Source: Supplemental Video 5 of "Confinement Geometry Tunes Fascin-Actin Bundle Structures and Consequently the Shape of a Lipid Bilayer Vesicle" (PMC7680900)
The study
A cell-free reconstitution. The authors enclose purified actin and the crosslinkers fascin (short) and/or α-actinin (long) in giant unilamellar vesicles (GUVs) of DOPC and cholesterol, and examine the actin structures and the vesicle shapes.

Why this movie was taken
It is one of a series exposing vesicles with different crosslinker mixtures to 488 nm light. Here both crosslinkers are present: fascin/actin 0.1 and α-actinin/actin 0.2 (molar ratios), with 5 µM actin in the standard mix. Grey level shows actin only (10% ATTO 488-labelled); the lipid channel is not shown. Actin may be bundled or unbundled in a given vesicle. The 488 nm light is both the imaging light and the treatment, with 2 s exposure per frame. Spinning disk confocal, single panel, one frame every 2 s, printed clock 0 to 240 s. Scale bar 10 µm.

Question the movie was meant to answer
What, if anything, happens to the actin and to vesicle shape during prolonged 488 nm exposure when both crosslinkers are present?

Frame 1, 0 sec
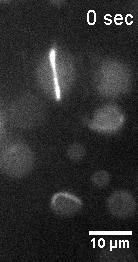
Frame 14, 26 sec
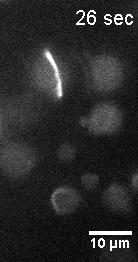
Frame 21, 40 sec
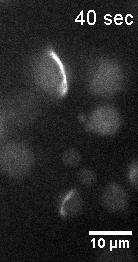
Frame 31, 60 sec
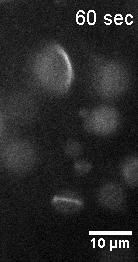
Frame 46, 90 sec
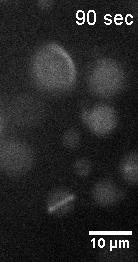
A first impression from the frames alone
Lumenal actin brightens as the bundle disappears, while bundle-free neighbours dim slightly. The frames show diffuse lumenal actin in this vesicle rising from faint at 0 s to the brightest in the field by 180-240 s. My earlier notes put the rise at about 40-50% over the first 100 s, mostly after 120 s. Bundle-free neighbours dim slightly, so uniform bleaching or a lamp change cannot explain it. Inference: bundled actin returns to the lumen as dispersed filaments or small bundles, so the bundle is dispersed and not merely bleached or hidden. Focus and drift also changed, and the early lumen edge was blurred, so some of the rise may be optical.

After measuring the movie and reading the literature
Dissolving actin bundle refills its vesicle with glow
In one large vesicle, and less securely in two smaller ones beside it, the evenly spread actin signal rose as blue light broke up the bundle while most neighbours dimmed; the paper already shows the large vesicle as an example of bundle disassembly, without measuring the rise.

What could not be tested comes first: a single actin plane, with no volume dye, no z-stack and no unexposed control, cannot show whether actin is conserved in the vesicle or whether it ends as monomers or filaments.

Within those limits the observation stands. The large vesicle's lumen rises 37-43%, almost all of it after 80 s, later than the first reader thought. Three of three vesicles that lose a bundle in this field rise: the large one, a small one by 28%, and one entering at the right edge, weakly. Four of five neighbours dim, but one rises 12%, and one of the dimming ones has a bright rim at first and is not a clean control.

Part of the rise is optical. After about frame 70 the large vesicle's edge blurs, its section shrinks and its flat profile becomes a dome, as expected if it rounds up or shifts in z. Yet roughly 20% had been gained by frames 61-70, mostly while the edge was sharpening and the profile flat. Summed over the section, lumen signal gains 17% or, by a stricter percentile, 10%, while the blurred bundle-free neighbour loses 13%. For the small vesicle the same sum gives +11% or -3%, so its 28% may be largely geometric. A bundle hidden out of plane is unlikely, since late texture is no greater than in neighbours, although streaks show at frames 74-77 and 113.

Other movies are mostly in agreement. Videos 2 and 3 rise, one vesicle each. In Video 1 two of four vesicles rise clearly and briefly before bleaching wins, one weakly, and one hardly at all. Video 4 is inconclusive. In Video 6, where alpha-actinin bundles persist, the one measurable lumen only dims.

I conclude that the bundle is dispersed and adds signal to the lumen in the large vesicle (about 80%). That the released material is 'filaments or small bundles' is untested, hence partly supported. Photodamage as the cause is borrowed from Litschel and colleagues, who report that increased laser power depolymerises actin in vesicles.

The source paper already displays this vesicle, with the same interior filling, in Supplementary Figure 3d, shows lumens filling in Figure 1 and calls the process light-driven de-polymerization. Figures 2-4 do not bear on it. What is left is a number and a neighbour comparison: useful, but ordinary.

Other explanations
1. Geometry or focus alone. For: edge blur 2.2 to 5.2 px, radius 22.7 to 18 px, flat to domed profile, larger vesicles tending brighter; step 86 to 96 at frames 73-78 falls in this period; D flat in one integral; E +12%. Against: rise in sharp, flat-profile frames; section integral of A; Video 2. Sole cause about 15%; contributor after frame 70 about 65%.
2. Bundle only rotated out of plane, its blur lighting the lumen. For: bundle moves to the rim; streaks at frames 74-77, bright centre at 113. Against: core texture falls to 0.03, no higher than in B and C, and the same measure reads 0.33 with the bundle visible. About 5%.
3. Lamp, rescaling or bleaching: most neighbours dim and background falls 22 to 16. Under 2%.
4. Label brighter when depolymerised: untested; cannot be told apart from redistribution here. About 10% as contributor.

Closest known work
PMC7680900 (source, opened): same vesicle and same conclusion of disassembly; only the measurement is missing. PMC8050101 (Litschel 2021, opened at passages) is the nearest independent paper: raised laser power makes 'the actin filaments depolymerize after some time due to photodamage' and vesicles relax; lumen signal not mentioned in the passages read, its figure and movie not viewed. PMC8478941 (opened at passages): fascin/alpha-actinin sorting in vesicles, no light-induced disassembly in passages found. PMC10101338 and PMC9134502 (abstract openings only): light-switched synthetic filaments, different chemistry. Left as new: only the numbers and the neighbour comparison.

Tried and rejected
Disk-edge fit failed on A in frames 1-10 because of the bundle. Early lumen masks are contaminated by bundle blur; frames 31-40 used as second baseline. First tracker on Video 3 gave a flat 30th percentile (27.5 to 27.7) and a lumen integral of +9%; a disk tracker excluding the bundle gave +27%. The Video 3 mask in a check was much larger than the vesicle and is dropped. Hand-placed circles in Video 1 replaced by template tracking, which sits off the largest vesicle at frame 1. An exact bundle-loss = lumen-gain balance was rejected because the bundle is clipped and only one plane is imaged.

